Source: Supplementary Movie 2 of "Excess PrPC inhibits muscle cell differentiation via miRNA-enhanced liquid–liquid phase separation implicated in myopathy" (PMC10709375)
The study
The authors use C2C12 mouse myoblasts, a muscle precursor cell line, to study how PrPC and microRNAs (miRNAs) affect each other, including how both are distributed inside living cells.

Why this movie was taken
It is a control for films of PrPC fused to mCherry. The living C2C12 cells here stably express mCherry alone (red), without PrPC, and were transfected with a miRNA carrying the dye FAM (green); the methods name miR-214-3p, at 10 µM according to the text. Imaging began about 30 min after transfection, on an Airyscan confocal microscope with a 63x oil objective (561 nm and 488 nm excitation). Three panels show the same field; from their appearance they are red, green and merge, left to right, though they carry no channel labels. The printed clock runs from 0 to about 3 min 30 s; the frame interval is not stated. Scale bar 5 µm.

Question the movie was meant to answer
How are mCherry and the labelled miRNA distributed in the cell, and does either distribution change over time?

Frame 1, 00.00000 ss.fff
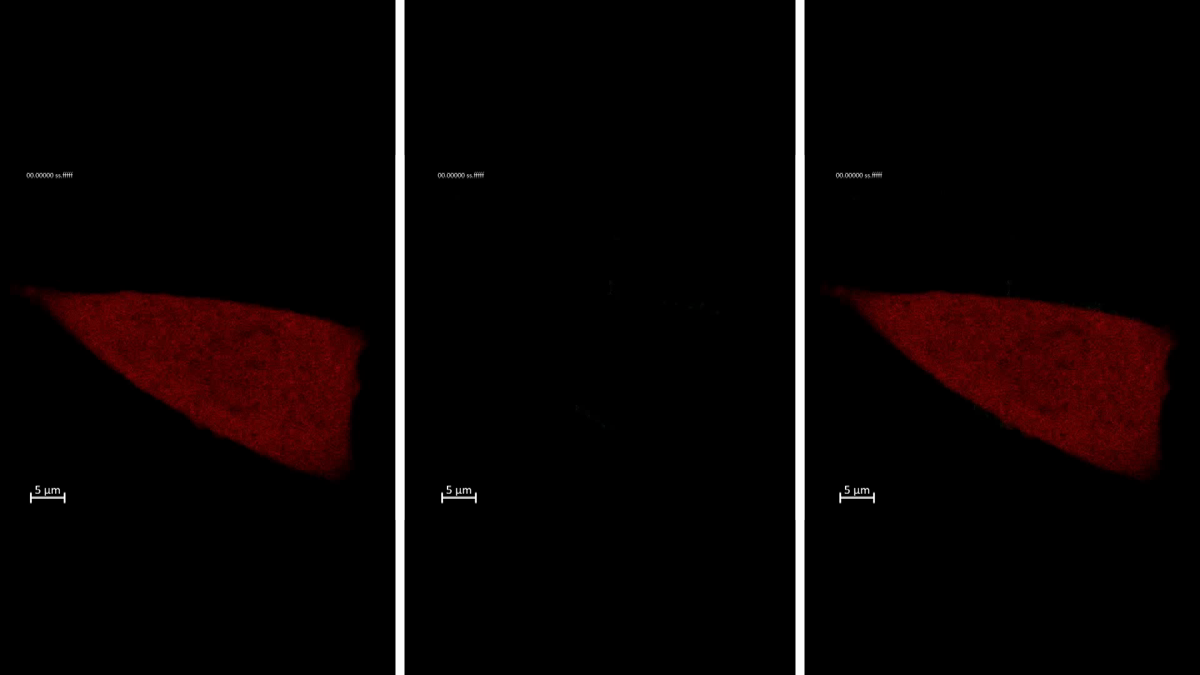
A C2C12 myoblast, a muscle precursor that can later fuse into myotubes, is making mCherry without its PrPC partner. Free mCherry is a small, soluble protein of about 27 kDa with no targeting signal. In other cells it diffuses through the cytosol and passes through nuclear pores, so it should show the space open to it. Transfected RNA normally enters in carrier complexes, largely by endocytosis, and in other cells only a minority of it escapes endosomes to the cytosol (PMC12217163), where Argonaute is. The control asks whether mCherry alone gathers into structures or draws miRNA to itself; if not, any such behaviour of PrPC-mCherry can be credited to PrPC.

At the start, mCherry fills the roughly 50 µm of cell in view almost evenly, from a tapered process that runs out of the field to the broad end. One weak spot about 1 µm wide, some 35% brighter than its surroundings, lies 2–3 µm behind the broad end; it could be a local fold or thickening, and it carries no FAM signal. The small dim patches mid-cell are probably structures that exclude mCherry, either organelles or nucleoli; no clear nuclear outline decides. FAM-miRNA is barely detectable: a few faint specks lie just outside the cell's long edges, perhaps complexes stuck to the surface, and none stands out inside. About 30 min after transfection, little miRNA may have entered, or FAM, which dims in acid (PMC2823659), may be too dilute or quenched in endosomes to be seen.

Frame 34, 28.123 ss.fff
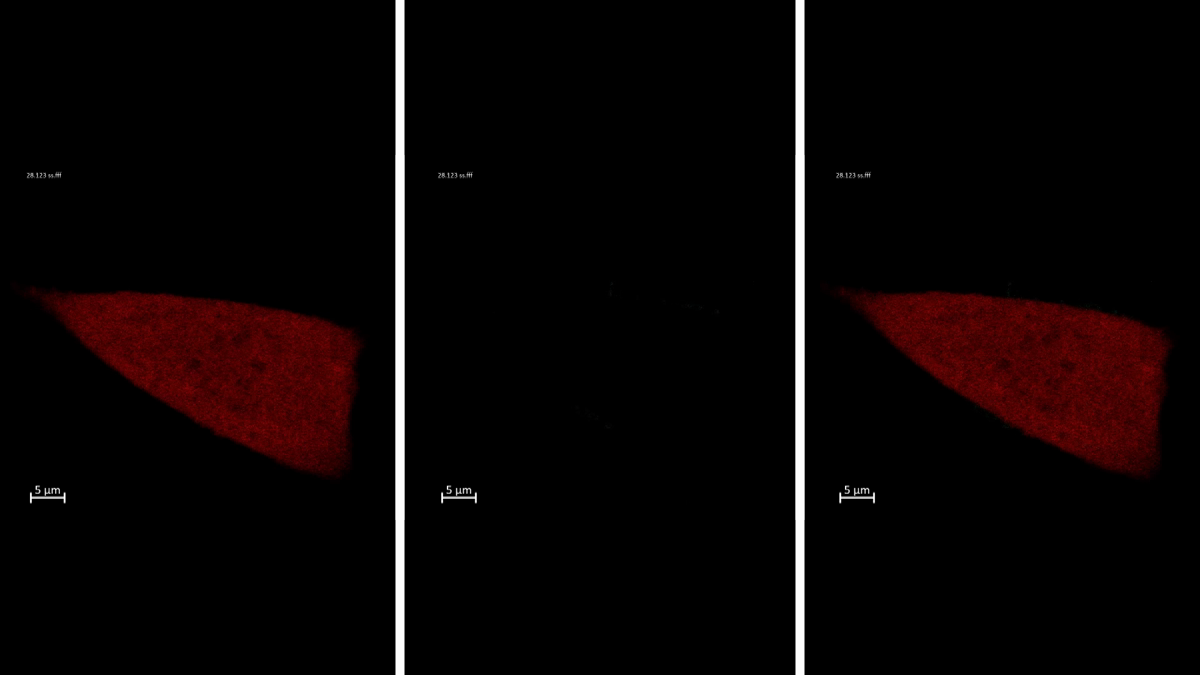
The myoblast keeps free mCherry dispersed through its body for the first 28 seconds, at similar brightness in the tapered half and the broad end. A protein this small typically diffuses several micrometres within a second or so in cytoplasm, so without a binding site any local excess would quickly spread out. The one exception is the weak bright spot behind the broad end, which holds its place in every view at about 1.3–1.4 times its surroundings and still has no FAM signal. A fold or thicker spot that holds more cytoplasm would explain it better than a condensate, but that is a guess.

The mid-cell dim patches stay where they are; only their contrast varies between views about 4 s apart, as noise or small focus changes would produce. Fixed patches fit nucleoli or anchored organelles rather than travelling vesicles.

The margin is not still. Two low bumps present on the lower long edge at the start shrink, the larger nearly flat by 28 seconds, and the tapered process and broad end each draw in by roughly half a micrometre while the long edges hold. Weak contraction or loosened adhesion could do this.

FAM-miRNA does not visibly accumulate inside, and the faint edge specks stay put. Brighter specks outside the cell last one view each; at least two also give mCherry-channel signal, so they are probably drifting debris rather than pure miRNA complexes.

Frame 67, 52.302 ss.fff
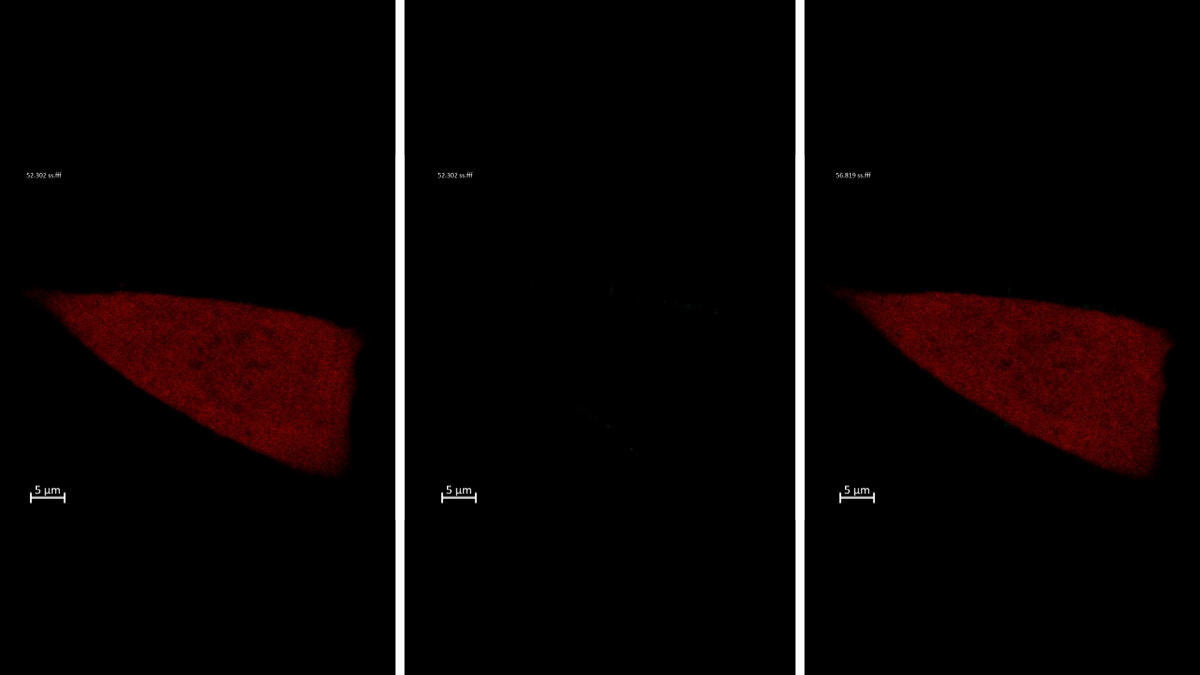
The myoblast still holds mCherry dispersed through its body, with no new puncta forming. The weak bright spot behind the broad end loses definition from about 40 seconds and merges into a slightly brighter zone, which fits a changing fold better than a stable condensate. The protein's signal is only about 3% lower than at the start, as expected if bleaching slowly depletes a freely mixing pool.

The compact mid-cell dim patch keeps its position within about 0.3 µm and its contrast, and the smaller patches around it also hold their places. Such stability over 50 seconds suits nucleoli or organelles anchored around the nucleus, though no nuclear outline is clear enough to choose.

The two ends of the cell continue to draw in slowly: the thicker part of the tapered process is now 1–2 µm shorter than at the start and the broad end about 0.5 µm back, while the long edges stay fixed. Because the interior patches do not shift with them, drift of the whole field does not explain it.

FAM-miRNA still does not build up inside, and the edge specks remain, so no uptake is visible. A bright speck above the cell appears for one view and gives both signals, so it may be autofluorescent debris or a cell fragment rather than a pure miRNA complex.

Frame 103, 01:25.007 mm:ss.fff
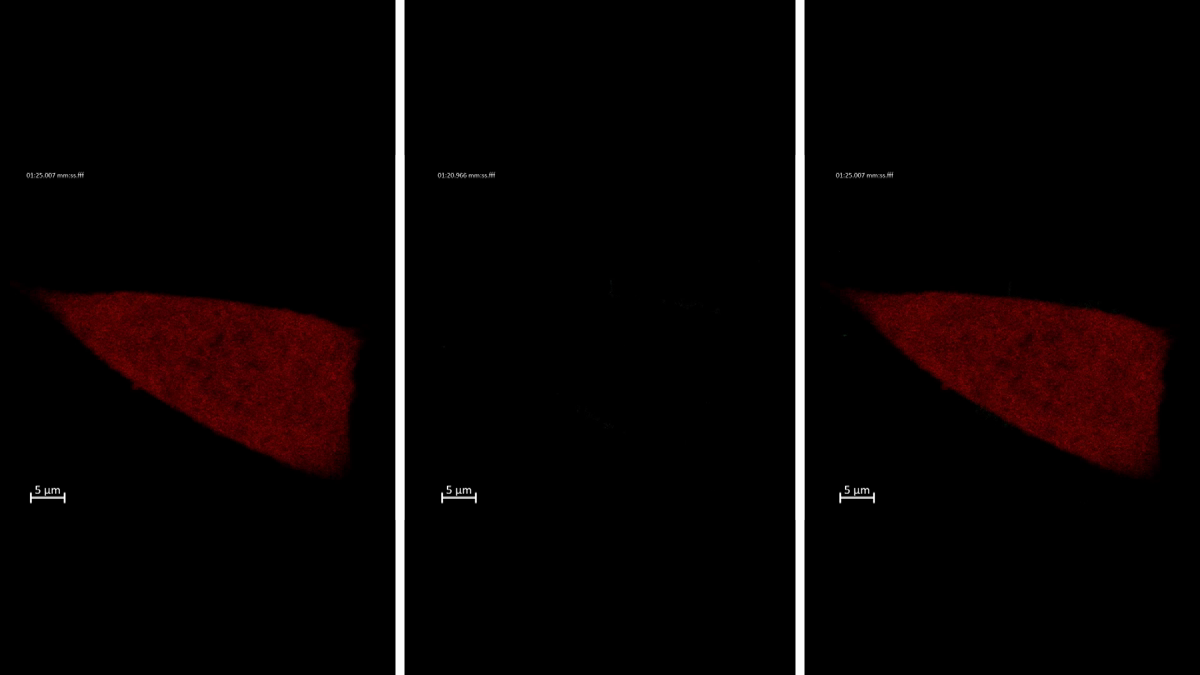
The myoblast keeps free mCherry dispersed through another half minute. No puncta form, so the protein still shows no sign of strong binding anywhere, and its signal is now about 6% below the start, probably from bleaching.

The compact mid-cell patch varies in contrast but holds its place, as do its neighbours. Patches fixed for nearly a minute and a half fit nucleoli or anchored organelles more than travelling vesicles, but no clear nuclear outline decides between them.

The tapered process keeps drawing back, with its thicker part now about 2 µm shorter than at the start, and by 01:25 it ends in a thin, faint thread. That is what a retraction fibre, a strand left attached as a cell pulls in, would look like. The broad end is also just under 1 µm back from its starting line. A small mCherry-containing bump appears on the lower long edge in the latest view; it is a slight outward push or fold of the margin.

FAM-miRNA still does not build up inside. The edge specks keep their positions but weaken to roughly two-thirds of their starting signal, perhaps through bleaching, with no inward movement to suggest uptake. A faint speck near the tapered process is outside the cell.

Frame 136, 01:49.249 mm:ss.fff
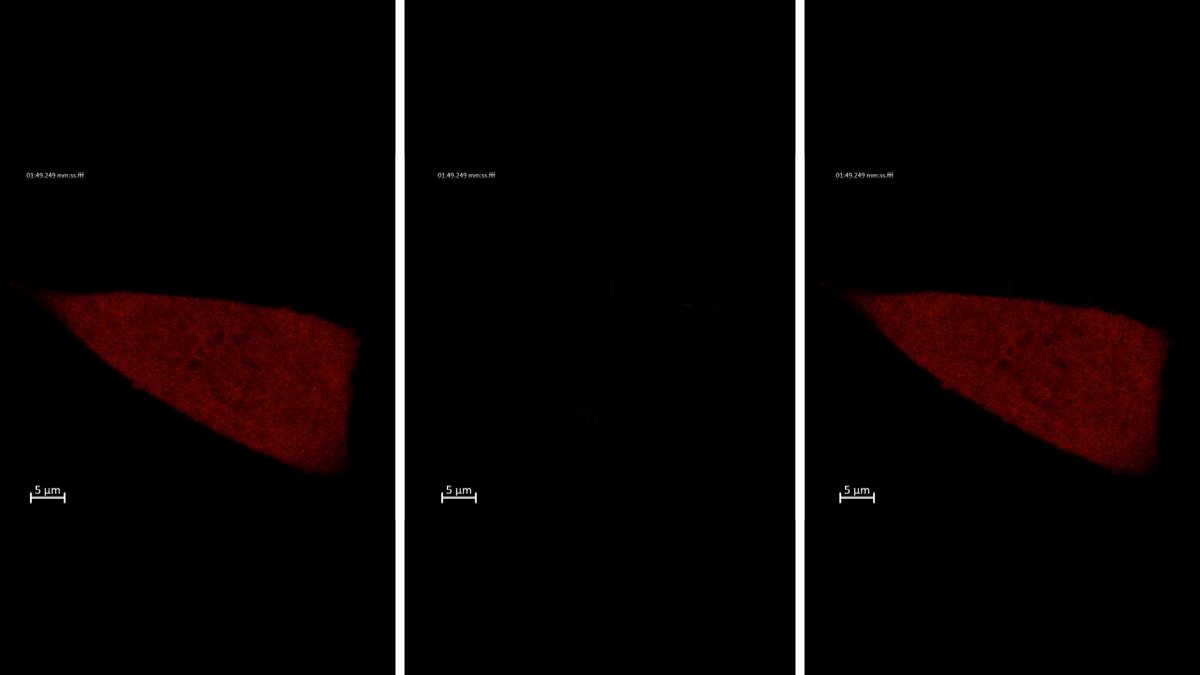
The myoblast keeps free mCherry dispersed through nearly two minutes, with no new puncta inside, so the control still gives no sign that mCherry alone condenses or draws in miRNA.

The cell's edge is more active than its interior. The bump on the lower long edge persists for the full 24 seconds, strongest at about 01:37, when it stands out by roughly 0.5 µm, and then starts to shrink. A second low bump grows on the upper edge near the broad end, probably local actin-driven ruffling, though actin is not labelled. Between them the broad end continues to ease back, now more than 1 µm behind its starting line.

The mid-cell dim patches keep their arrangement: one compact patch with a scatter of smaller ones. Several small bodies fit organelles crowded around the nucleus somewhat better than nucleoli alone.

FAM-miRNA shows no build-up inside. A particle about 3 µm beyond the broad end is bright in both channels at 01:41, is a weaker streak about 2 µm away 4 s later, with little FAM signal, and then is gone. It was probably drifting debris or a cell fragment, and the cell is not seen taking it up.

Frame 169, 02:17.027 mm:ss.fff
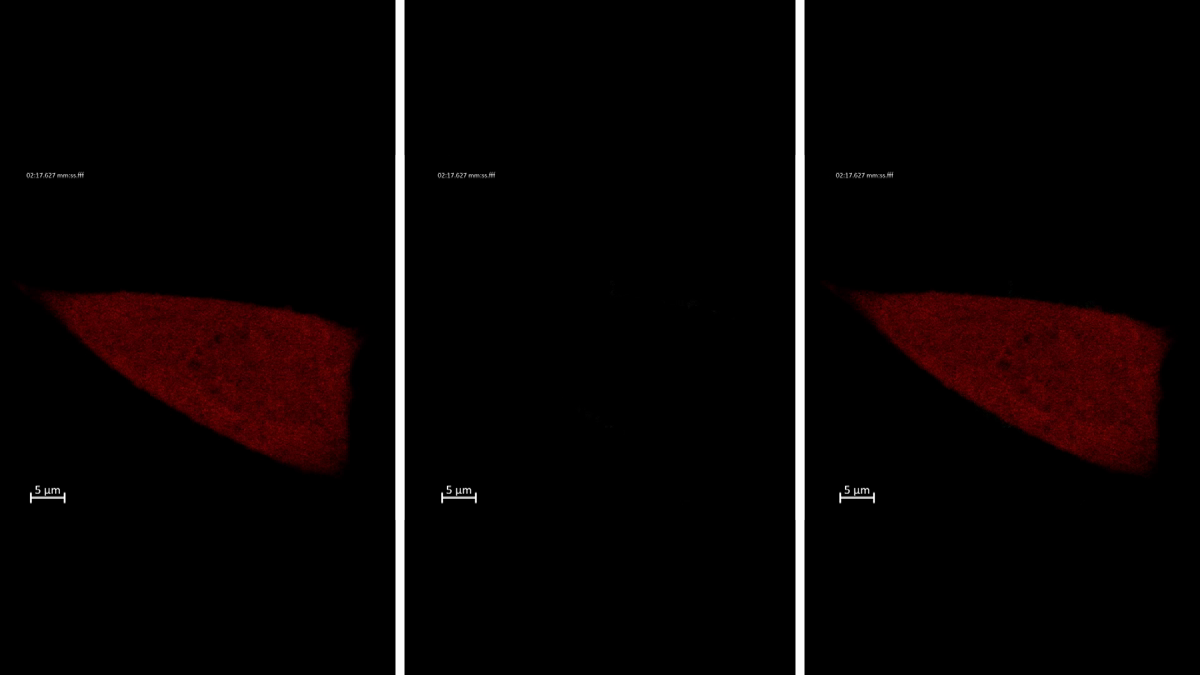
The myoblast lets one part of its edge subside while another stays raised, and free mCherry stays dispersed without new puncta. The bump on the lower long edge shrinks steadily and is gone by about 02:05, so it probably retracted or folded out of the optical section. The bump on the upper edge near the broad end is at its highest, about 0.5 µm, from 01:53 to 02:10 and is clearly lower by 02:17. Such slow, local changes fit weak actin-driven ruffling. The tapered process now shows a fine mCherry-containing thread beyond its thicker part, as a retraction fibre would, and the broad end lies about 1.5 µm behind its starting line, so the cell is drawing in at both ends rather than migrating.

The compact mid-cell dim patch and its smaller neighbours hold a fixed arrangement that traces part of an oval about 10–12 µm across. Organelles crowded around the nucleus could produce this, but mCherry enters nuclei and shows no clear boundary here, so that remains a guess.

FAM-miRNA still does not accumulate inside, and its edge specks fade further. Another particle about 3 µm beyond the broad end gives both signals at 01:57 and mCherry-channel signal alone at 02:01; a fainter mCherry-channel speck lies 5 µm lower at 02:05, then nothing. It is probably drifting debris, with no contact or uptake seen.

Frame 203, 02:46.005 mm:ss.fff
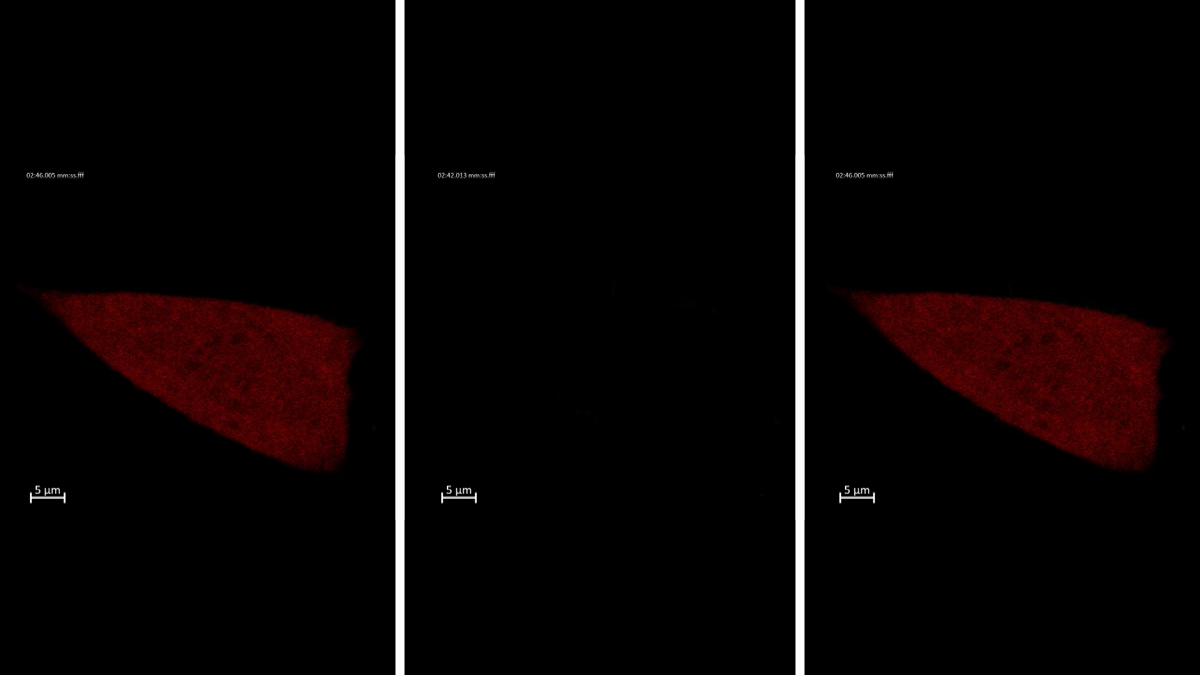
The myoblast holds its interior steady for another half minute, with free mCherry dispersed and forming no new puncta. Its signal is about 14% below the start by 02:46, which again fits bleaching of a freely mixing pool. The dim patches keep their arc mid-cell, and the compact one varies in contrast without moving away, which supports structures held in place, probably beside the nucleus, with noise or focus changing how dark they look.

The upper edge near the broad end, still uneven at 02:21, is nearly smooth by 02:29 and flat by 02:42, as if the small ruffle has subsided. The middle of the broad end has stopped drawing in, but its lower corner now begins to pull back, by roughly half a micrometre.

A bright particle giving both signals sits 2–3 µm beyond the broad end at 02:33 and 02:37. At 02:42 a mCherry-channel particle without FAM signal lies about 4 µm further along, still about 3 µm from the cell, and only a faint trace remains at 02:46. It lingers longer than earlier ones, perhaps because it was settling or loosely held on the substrate, but the cell neither touches it nor visibly takes it up. FAM-miRNA still shows no build-up inside; the FAM panel's last view is from 02:42.

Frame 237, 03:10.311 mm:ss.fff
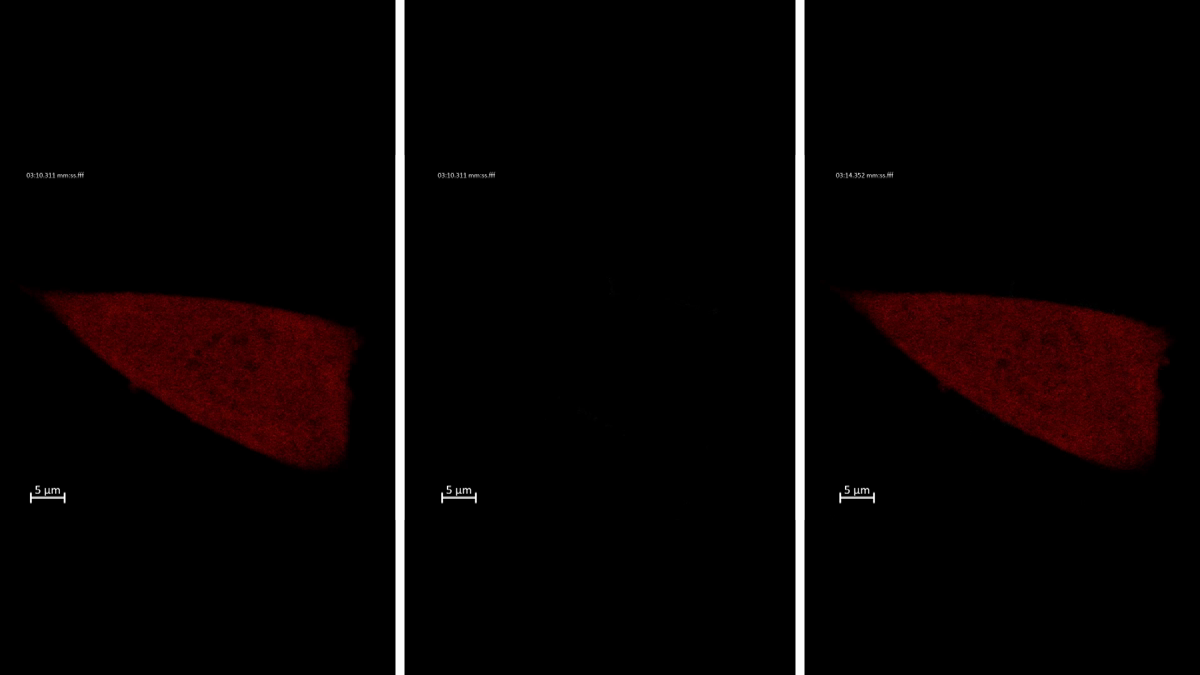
The myoblast becomes slightly active at its margin again while free mCherry stays dispersed, with no new puncta. A small mCherry-containing bump begins to show on the lower long edge by about 02:54, is clear by 02:58 and remains through 03:10. It rises within about 0.3 µm of where the earlier bump disappeared, so the same spot on the membrane has probably pushed out twice, perhaps through local actin assembly at a persistent site. A fold moving in and out of the optical section could look the same. The broad end becomes slightly uneven by 03:06 to 03:10, but the cell does not advance: its middle stays about 1.7 µm behind where it began, and its lower corner is still pulling back.

The mid-cell dim patches keep their general arrangement, and the compact one holds its place as its contrast varies. This still fits anchored organelles, without ruling out nucleoli.

FAM-miRNA still does not build up inside. Its barely visible edge specks stay put, and no specks gather at the new bump, so nothing links this edge activity to uptake.

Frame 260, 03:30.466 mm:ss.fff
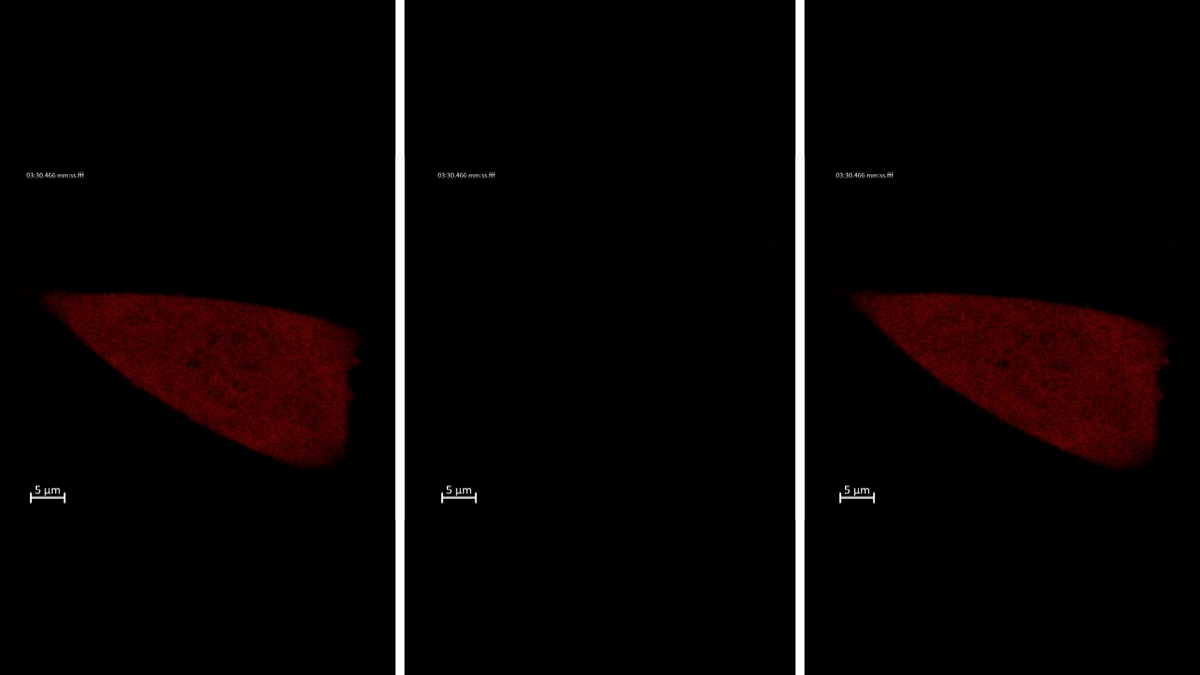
The myoblast ends the film with free mCherry still dispersed through its body, about 15% dimmer and without new puncta. The second bump on its lower long edge is still clear at 03:26 and only weaker at 03:30, so its withdrawal is just beginning as the film stops. A protrusion rising twice at one spot fits local actin assembly and collapse, though a shifting fold remains possible. At the broad end the cell pushes out a small finger of just over 1 µm by 03:14, and it persists to the end; it is short enough to be a small filopodium or ruffle. It does not carry the cell forward, since the lower corner has drawn back by about 1 µm overall, half of it since 02:46, and the tapered process has shortened further.

The compact mid-cell dim patch and its neighbours have held their places within a fraction of a micrometre, so they are probably anchored organelles or nucleoli; this film cannot separate them.

FAM-miRNA never builds up inside. Its faint edge specks remain, at less than half their starting signal, and a dim particle lies well outside the broad end at 03:26 and 03:30, without contact. Over three and a half minutes, mCherry alone neither condenses nor visibly recruits miRNA. With so little miRNA detectable inside this one cell, however, the film tests recruitment only weakly.

